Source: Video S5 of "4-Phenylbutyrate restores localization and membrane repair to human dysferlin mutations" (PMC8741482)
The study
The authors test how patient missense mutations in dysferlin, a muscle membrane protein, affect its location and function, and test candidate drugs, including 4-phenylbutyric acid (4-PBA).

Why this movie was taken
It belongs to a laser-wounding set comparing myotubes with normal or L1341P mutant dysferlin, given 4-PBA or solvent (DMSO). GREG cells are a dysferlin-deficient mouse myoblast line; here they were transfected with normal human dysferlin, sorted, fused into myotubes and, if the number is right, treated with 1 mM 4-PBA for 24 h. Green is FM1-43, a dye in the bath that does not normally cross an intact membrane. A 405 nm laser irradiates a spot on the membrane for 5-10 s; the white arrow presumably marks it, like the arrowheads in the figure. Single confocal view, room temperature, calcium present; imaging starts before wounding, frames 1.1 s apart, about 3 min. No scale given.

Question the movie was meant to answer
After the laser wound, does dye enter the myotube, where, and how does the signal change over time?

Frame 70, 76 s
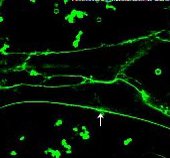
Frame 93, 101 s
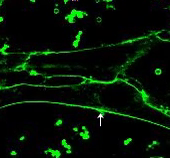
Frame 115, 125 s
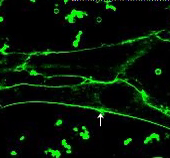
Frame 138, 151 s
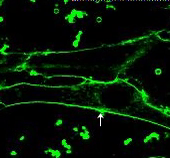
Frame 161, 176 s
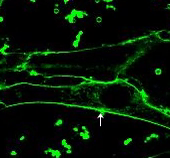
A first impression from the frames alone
Internal label keeps rising steadily after the wound core levels off. Seen: streak and bump are about constant after roughly 125-135 s, while internal speckles keep gaining to the last frame without flooding or a plateau. Established: a resealed cell is expected to plateau, and an open wound to fill quickly. FM1-43 can also permeate some large-pore cation channels. Inference: besides a tiny residual hole, the cell could have a low-conductance route such as photo-oxidised leaky lipid or wound-opened cation channels, or local compensatory endocytosis. No discrete gap or inward plume is seen, so a graded permeability lesion deserves testing. This cell should not be scored simply as repaired or failed.

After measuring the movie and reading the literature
Wounded muscle cell keeps slowly taking up dye
In this one muscle cell with normal dysferlin, dye keeps building up slowly on inner membranes until filming ends, while a small patch at the laser wound stops brightening; whether dye is still entering, or earlier dye is only spreading, was not tested.

The deciding test cannot be run on these films: dye added or washed out after about frame 130. So whether dye still enters late is untested. What follows is one cell, S5, compared with five other movies.

FM1-43 glows when it reaches lipid, so a breached cell lights up from within. In S5 a small patch at the wound has 87% of its final brightness by about frame 115 and is flat after about frame 143. The interior, measured away from plasma membrane and wound, rises 0.149 grey levels/s to the end (0.141-0.158), no slower than before. Neighbour cytoplasm and debris are nearly flat. The first reader's contrast is therefore real but narrower than stated: the "streak", which is cytoplasm beside a dark nucleus, keeps rising, and so does unclipped cytoplasm within 14 px of the wound.

Does it recur? A slow interior rise with no plateau appears in S2 (WT) and S7 (rescued mutant), 2 of 3 other low-uptake movies; S4 is too weak and drifts. The core plateau does not appear in S2 and is unclear in S7. In S1, which fails to reseal, near-wound signal levels while distant signal climbs even without clipped pixels; S6 could not be tested because almost every near-wound pixel clips. One of two is enough to show that a level core can occur in an unsealed cell, not that it usually does.

My best guess, about 50%, is slow continuing entry at the wound with trapping on endomembranes. Uptake is confined to the wounded cell and starts near the wound, and the late interior gain exceeds everything the visible core holds, without the core dimming. Against it, the core levels at a modest brightness that other parts of the cell exceed, so it is not simply full. Largely stopped entry with redistribution from outside the plane stays at about 30%. Local endocytosis, channels and oxidised lipid were not tested and are not needed.

The paper already plots the continuing rise: in Fig. 4B the WT+4-PBA mean (n=19) climbs nearly linearly to about 26 units, against about 80 for the untreated mutant; WT curves in Figs S8 and S9 also still rise. The text calls WT resealing rapid. PMC4942495 supplies the mechanism, and PMC7432481 scores a plateau as repair and unabated increase as failure. What remains new is a small flat core in one cell. The useful caution is that low uptake and completed closure are different claims.

Limits: one plane, compressed video, faint signal cut to zero (62% of interior pixels at the start), inferred video number.

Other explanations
1. Entry largely stopped and earlier dye redistributes, about 30%. For: outward spread, core patch flat at low brightness, FM1-43 brightens on reaching membrane. Against: no in-plane source dims, late gain exceeds core content, no slowing. Out-of-plane stores untested.
2. Endocytosis, about 10%. For: speckled look. Against: general endocytosis should label neighbour and far-left cytoplasm, which stay flat; PMC4942495 calls endocytic uptake insignificant on this time scale. Local wound-triggered endocytosis is untested.
3. Wound-opened cation channels or photo-oxidised leaky lipid, about 6%. For: FM1-43 permeates some channels (PMC1779769, abstract only). Untested; nothing seen requires them.
4. Focus, codec or display artefact as main cause, about 4%. Against: drift at most 0.1 px, debris and neighbour nearly constant, rise between keyframes. Clipping does shape onset and the core-membrane plateau.

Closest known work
Nearest: PMC4942495 (passages read): entering FM1-43 partitions into internal membranes and signal accumulates until repair is completed; endocytic signal insignificant. Same mechanism; non-muscle cells; no core/interior split in the passages read.
PMC8741482 (source, opened): plots the same non-plateau group mean for WT+4-PBA; no core/interior split.
PMC7432481 (passages read): a plateau is scored as repair, unabated increase as failure. This cell would fall nearer failure despite low uptake. Myoblasts and mouse fibres, 10 ms pulse for cells, 37°C.
PMC3362551 (passage read): WT fibres show rapid halt of dye entry. Differs: no halt here.
PMC13464014 (opening passages only): dysferlin loss gives prolonged leak. PMC7565960 (passages): FM kinetics as repair readout. PMC7895973 (abstract only): closure timed by calcium.
Left as new: only that a small core patch levels while the interior rises, in one cell.

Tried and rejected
Streak plateau: not found. Whole near-wound plateau: not found in unclipped pixels. Membrane saturation as the cause of the S5 core plateau: disfavoured by its low level. My earlier count of 2 of 2 failed-repair movies: reduced to 1 of 2 after excluding clipped pixels. Saturating exponential: collapses to a line. Focus or drift: at most 0.1 px in S5. In-plane core as sole source: insufficient. Diffusion coefficient from onset: not attempted, black clipping and nucleus distort it. S7 within 14 px: small and erratic (end gain 5.4). S2 beyond 40 px: non-monotonic. S2 and S7 neighbour boxes changed by +12.8 and +5.8, so only the main movie has a clean neighbour control.

